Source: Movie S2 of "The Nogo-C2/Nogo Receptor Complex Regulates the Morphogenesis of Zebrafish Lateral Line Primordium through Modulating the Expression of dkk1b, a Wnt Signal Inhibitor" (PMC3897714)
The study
The authors inject zebrafish embryos with morpholinos against Nogo ligands, receptors and co-receptors and examine the posterior lateral line. This sensory system forms from the primordium, a cell cluster that in normal development travels along the trunk toward the tail and deposits groups of cells that become neuromasts.

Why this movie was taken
It shows one living embryo injected at the 2-4-cell stage with a morpholino against p75, a Nogo co-receptor; companion movies show a control-morpholino embryo and other knockdowns. The embryo carries the CldnB::lynEGFP transgene (green), used to follow the primordium; other tissues also appear green. It was anaesthetised and embedded in agarose. Single panel. Recording began at 28 h post-fertilization; the methods give confocal z-stacks every 30 min over 15 h, but whether every movie frame follows this is unsure. No clock or scale bar is visible in the frames seen.

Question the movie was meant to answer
How do the position, shape and size of the primordium behave over time when p75 is knocked down?

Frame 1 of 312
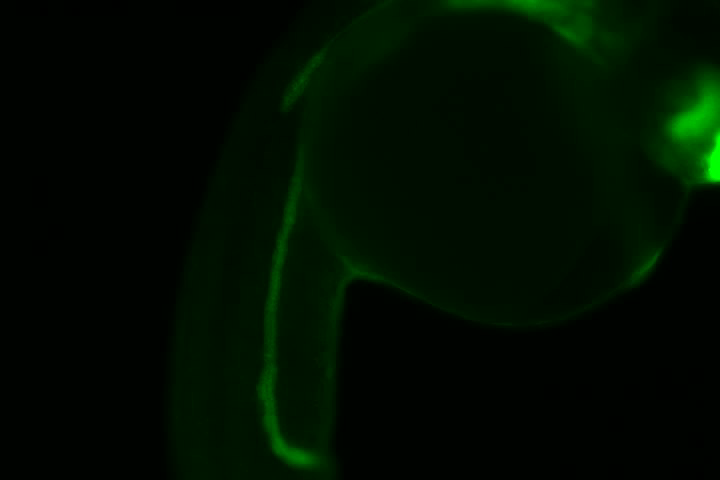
The posterior lateral line is built by a migrating epithelium. The primordium, a cohesive cluster of roughly a hundred cells, leaves the region behind the ear and crawls under the skin toward the tail. In other work, its leading cells follow a stripe of the chemokine Cxcl12a through Cxcr4b, while Fgf signalling organises trailing cells into rosettes that are deposited as proneuromasts. Here the p75 co-receptor has been knocked down, to test whether the cluster still travels, holds together and keeps its size.

The primordium is probably the short, tapered cluster on the anterior trunk, beside the rear of the yolk ball. It is compact and elongated along the body axis, so the cells have assembled into a collective. A faint thread runs headward from its rear, probably interneuromast cells already paid out, which would mean that migration has begun. At about 28 h the cluster still lies well forward of the yolk extension, whereas in normal embryos it nears the anus by about 30 h (PMC1847803). That could mean slow or late migration, though one frame without the control cannot show this. No deposited proneuromast is clearly resolved behind it.

The transgene also marks other epithelia. The long continuous line along the yolk extension, bending ventrally at its end, is most likely the pronephric duct reaching the cloaca, not a trail left by the primordium. It offers a landmark for judging progress. Strong signal also comes from head epithelia and parts of the yolk's covering layer.

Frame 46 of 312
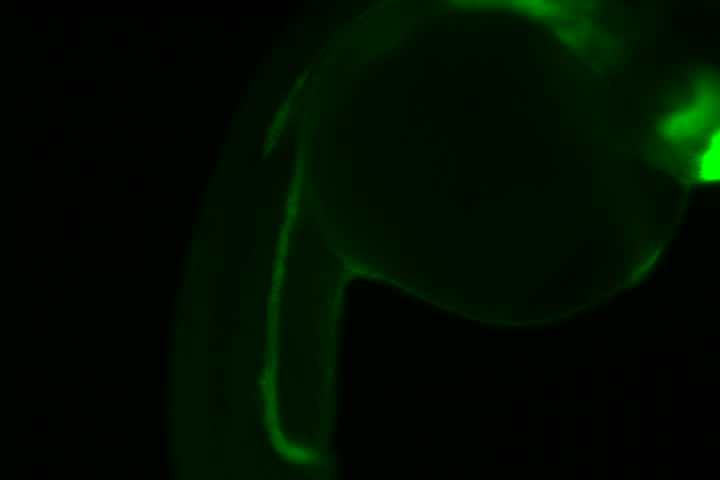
The p75-depleted primordium is migrating. Its leading tip has moved steadily tailward along the flank, by roughly two-thirds of the cluster's starting length, and now lies alongside the front of the visible pronephric duct. The duct and yolk stay nearly fixed, so this is crawling rather than embryo drift, which strengthens the identification of this cluster. The directed advance implies that its cells can still generate traction and read a guidance cue, probably the Cxcl12a stripe.

The front has advanced farther than the visible rear, so the cluster has become longer and its trailing end thinner and fainter. The rear cells probably lag while still attached, as they would before deposition, though weakened cohesion could look similar. Part of the lengthening may only reflect the cluster coming round the curved flank into better view. No separate proneuromast is resolved behind it. Whether this pace is slow cannot be judged without the control.

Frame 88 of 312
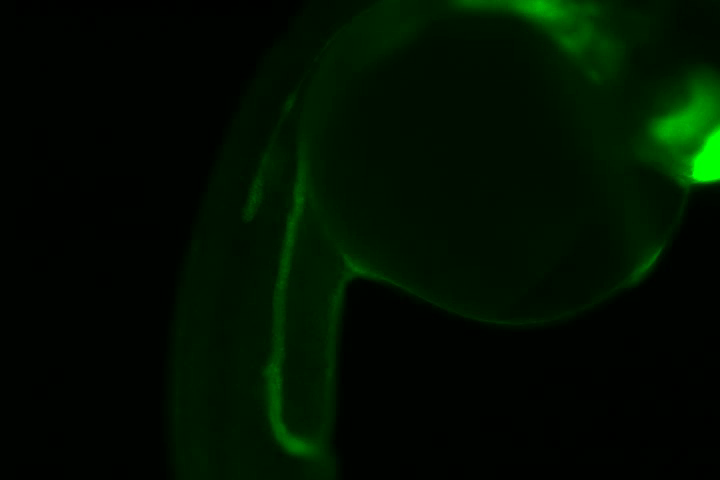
The p75-depleted primordium keeps crawling tailward while part of its rear falls behind, probably the start of the first proneuromast deposition. Its tip advances fairly steadily by about another two-thirds of the cluster's previous length and now lies well beyond the front of the visible duct, which barely shifts. The lead cells therefore still generate sustained, directed traction.

The rear creeps forward only a fraction as far. A small, brighter knot has become distinct there, joined by a thin, faint strand to a slender front group. This uneven advance makes real stretching a better explanation for the lengthening than a change in view alone. In normal embryos, trailing cells form rosettes, slow down and are left behind, with a thin chain of interneuromast cells between. The knot fits that, but no rosette is resolved and it is not clearly stationary. Reduced cohesion after p75 loss could produce a similar thin neck. The narrow front group may also mean a small primordium, which needs the control to judge.

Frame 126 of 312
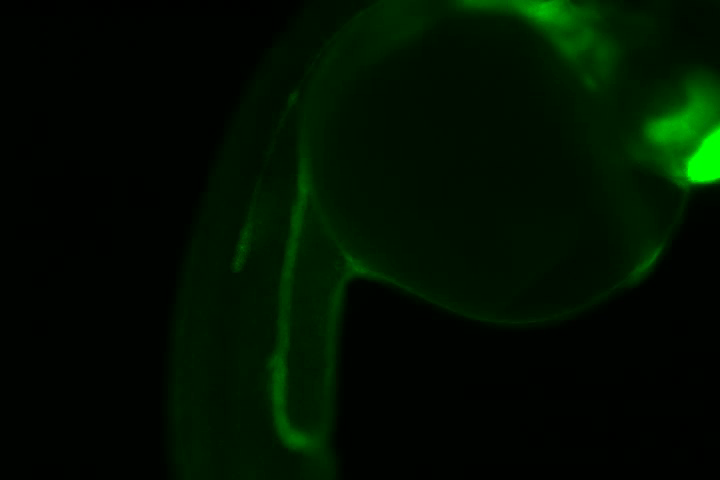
The knot behind the p75-depleted primordium now looks left behind, which strengthens the reading of a first deposited proneuromast. It stops creeping tailward and holds its place beside the yolk ball while the front group travels on, and the faint strand between them lengthens, probably a chain of interneuromast cells. The stationary knot makes general loss of cohesion a weaker explanation, although no rosette is resolved.

The front group stays together and keeps about the same length and width across this interval, so the loss of trailing cells that thinned it was largely complete before, and little more is being shed now. Its tip is about level with the front of the yolk extension. It advances in jumps because each time point is held for 12 to 13 frames; these are not pauses in crawling.

This is the eleventh time point. At one stack every 30 min it corresponds to 5 h of recording, or about 33 h. In normal embryos the primordium reaches the level of the anus by about 30 h (PMC1847803), so this one is late. A late start, slow crawling, general developmental delay or a cooler stage could each contribute, so the control is needed.

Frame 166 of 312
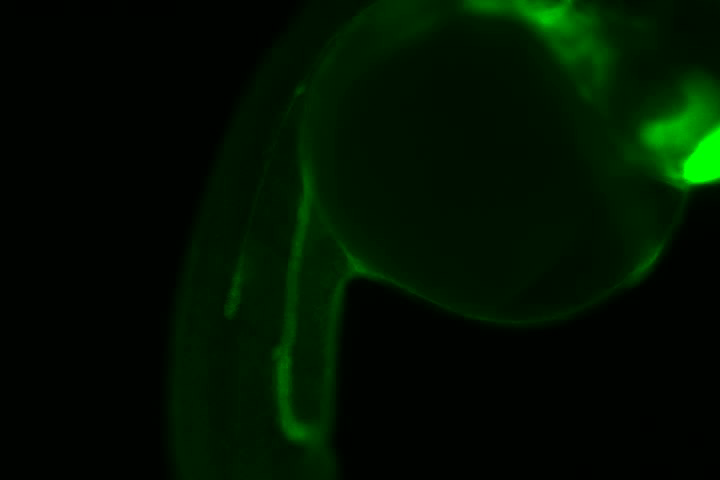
The p75-depleted primordium is still crawling tailward as one slender group, and its cells keep traction and direction after the probable first deposition. Its tip advances by about one cluster length, past the front of the yolk extension. The knot shifts slightly headward, but the duct does too, so it rides with the trunk and does not migrate, further support for a deposited proneuromast.

The faint strand now spans several cluster lengths without a second knot, so the cells along it are probably thin interneuromast cells. The front group keeps roughly its length and width, which argues against continued shedding or breakup. Division may be balancing the few cells paid out, but no division can be resolved.

If stacks were taken every 30 min, this is near 34.5 h, when the tip is normally already beyond the anus (PMC1847803). The lag therefore continues. It would do so after a late start as well as with slow crawling, so position alone does not separate these, and general developmental delay also remains possible.

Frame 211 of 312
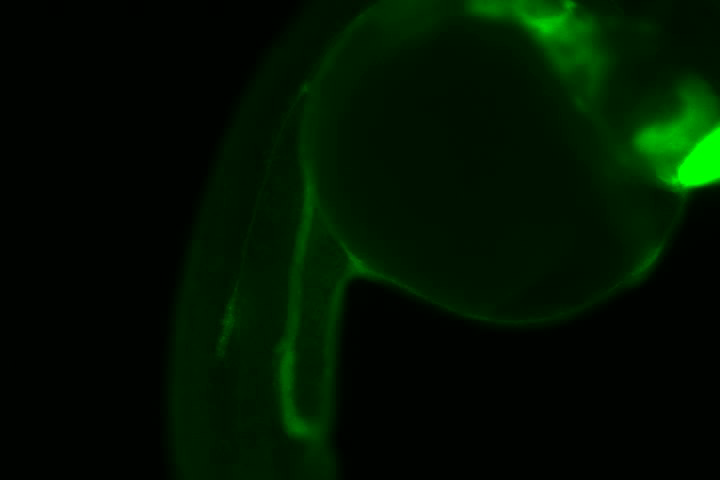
The p75-depleted primordium keeps crawling tailward, but it covers less ground than in the last interval and changes shape on the way. Its tip advances by somewhat less than one cluster length. The group first gathers into a shorter, broader wedge with little gain, then stretches forward and ends longer and narrower, with a slim leading part and a beaded rear. Its cells may be bunching and stretching as leaders pull ahead, or its trailing cells may be starting to separate for another deposit. A tilt or shift in focus could explain part of the thinning, so this is not firm evidence of weakened cohesion.

The faint strand still links the group to the first knot, which shifts only with the trunk, and no second knot has been left behind.

At roughly 36 h, if stacks were taken every 30 min, the tip is still more than a cluster length short of the cloaca, a level normally reached by about 30 h (PMC1847803). The primordium remains hours late, but a late start, slow crawling and general developmental delay could each contribute.

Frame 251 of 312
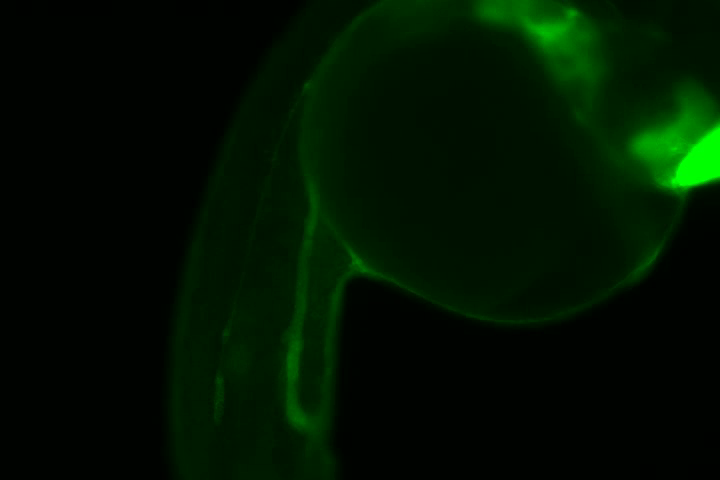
The p75-depleted primordium has shed a second, much smaller group of cells while crawling on to about the level of the cloaca. Its beaded rear thins to a faint neck, then a small knot separates and lags several cell-widths behind, still roughly in line with the strand from the first deposit. The stretching and beading just before this were therefore probably the start of the separation.

The knot may be a small proneuromast or just a clump of interneuromast cells; no rosette is resolved. It is still creeping tailward, by less than half as much as the tip, as trailing cells do when they slow down before settling. The remaining front group is shorter and very slender, so division has probably not replaced the cells left behind.

The tip gains more than one cluster length, faster at first and then more slowly. At roughly 38 h, if stacks were taken every 30 min, a normal primordium would be close to the tail tip, which it reaches by about 40 h (PMC1847803), so this one remains well behind.

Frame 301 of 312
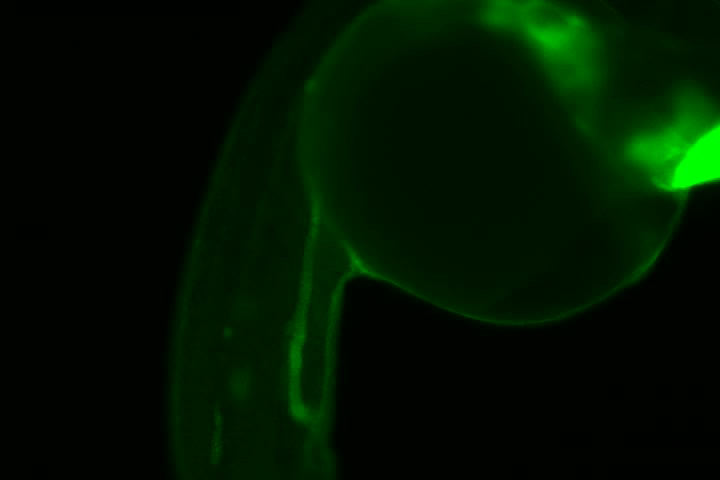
The second small group has now been left behind by the p75-depleted primordium, which crawls on past the level of the cloaca. The knot has stopped its tailward creep and rounds up beside the pronephric duct, while the gap to the front group roughly doubles. It is a tiny deposit, and its compact, settled form fits a small proneuromast better than a loose string of interneuromast cells, though no rosette is resolved.

The front group's tip gains about three-quarters of a cluster length and its rear somewhat less, leaving the group longer but no wider. Its cells still pull in one direction, but probably as a small, stretched collective. Its brightness holds while the interneuromast strand fades, so broken cell contacts along the strand cannot be inferred; focus may contribute.

A blurred patch deeper in the trunk also drifts tailward, a little more slowly than the front group, probably the opposite side's primordium. A second blurred patch headward of it barely moves and may be a deposit on that side.

At roughly 40 h, if stacks were taken every 30 min, a normal primordium would be reaching the tail tip (PMC1847803); this one has only just passed the cloaca.

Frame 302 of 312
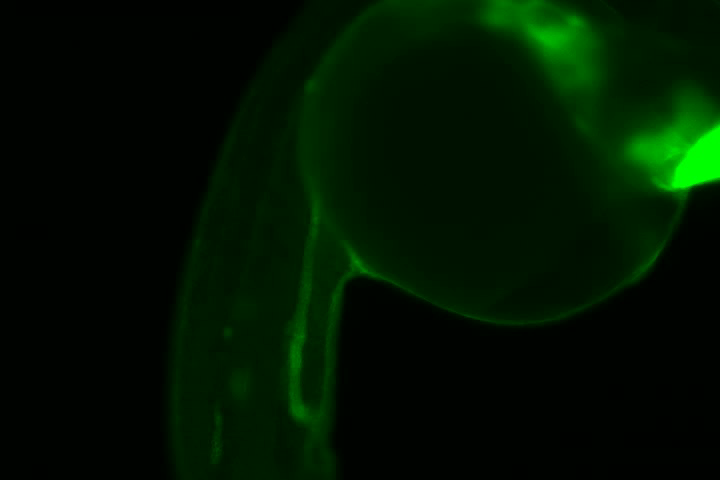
The p75-depleted primordium does not visibly advance or change shape over this single frame step. Its slender front group keeps the same length and position just past the level of the cloaca, and the small second deposit stays beside the pronephric duct with the same gap between them.

This stillness does not show that migration has stopped. Both frames show the same time point, the last of 25, because each is held for 12 to 13 movie frames. The cells could not reveal new crawling, shedding or division here. The reading therefore stands: a small, thin collective that still moves tailward from one time point to the next but lags far behind normal timing, with slow migration, a late start and general developmental delay still to be separated.

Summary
The lateral line primordium is a migrating epithelial cluster. In other work, its leading cells follow Cxcl12a while Fgf organises trailing cells into deposits. The movie consists of 25 time points, each held for 12 to 13 frames; times here assume one every 30 min from 28 h, so it covers about 12 h.

The p75-depleted primordium starts as a compact cluster beside the rear of the yolk ball, with a faint thread already behind it. By frame 88 (about 31.5 h) it has stretched, leaving a brighter knot behind a slender front group. By frame 126 (about 33 h) the knot holds its place in the trunk, probably as a first proneuromast, joined to the group by a thin strand.

The front group crawls on in uneven steps without turning back. It sheds a second, tiny knot and reaches the cloaca's level by frame 251 (about 38 h). By frame 302 (about 40 h) it is just past the cloaca and thin, after a slower final stretch. A normal primordium reaches the tail tip at about 40 h (PMC1847803). Its cells keep traction and direction, but the collective becomes small and late.

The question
The movie answers partly. Position is the clearest: the primordium moves tailward throughout (frames 1, 88, 166, 251 and 302). The control-morpholino primordium is already level with the front of the yolk extension when recording starts and reaches the cloaca about 6 h later. The p75-depleted one reaches those landmarks at about 5 h and 10 h, so it is 4 to 5 h behind. Its tip covers about 60% of the control's distance per time point if the magnifications match, as similar trunk depths suggest.

Its shape changes from a compact taper to a stretched cluster (88), then a slender group (166) and a narrow thread (302). Its visible size falls in two steps, as cells are left behind (between 46 and 88, and again between 211 and 251). The control group stays broader and more compact. Each movie shows two deposits.

The movie cannot show that p75 loss slows crawling. This embryo's yolk extension is also only about 60% as long as the control's, and its primordium passes it in about 5 h, no longer than the control. General delay, an altered body shape, tilt and morpholino toxicity therefore remain, and one embryo of each kind is too few. Rescue and stage-matched embryos are needed. Focus weakens the late size reading, and cells cannot be counted.

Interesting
1. The pronephric duct moves headward. A bump on it shifts farther than its cloacal end between frames 1 and 302, though both shift little at first. Duct cells may be migrating collectively, as known from about 29 h (PMC3399848), although trunk straightening could contribute; the duct's end also retreats in the companion TROY and Nogo-C2/NgRH1a knockdowns. The shift is clear; its cause is uncertain. Track duct nuclei against somites. The moving cloaca also flatters the primordium's progress.

2. The second deposit is tiny. It creeps tailward for a few time points, then stops and rounds up (frames 213 to 301). It lies a similar distance from the first as in the control if magnifications match, but nearly twice as far relative to the yolk extension. Too few cells, poor rosette assembly or weak proliferation could explain its size. Moderate confidence in the size, low in the cause. Count nuclei, label dividing cells with EdU, and image rosettes and Fgf reporters.

3. A blurred, deeper patch moves tailward slightly behind the front group (frames 166, 251 and 302), with a second, nearly still patch headward of it late on. They may be the opposite primordium and a deposit, which would suggest that both sides lag; a similar blurred twin accompanies the primordium in the control. Moderate confidence. Deeper z-stacks or a dorsal view would test this.

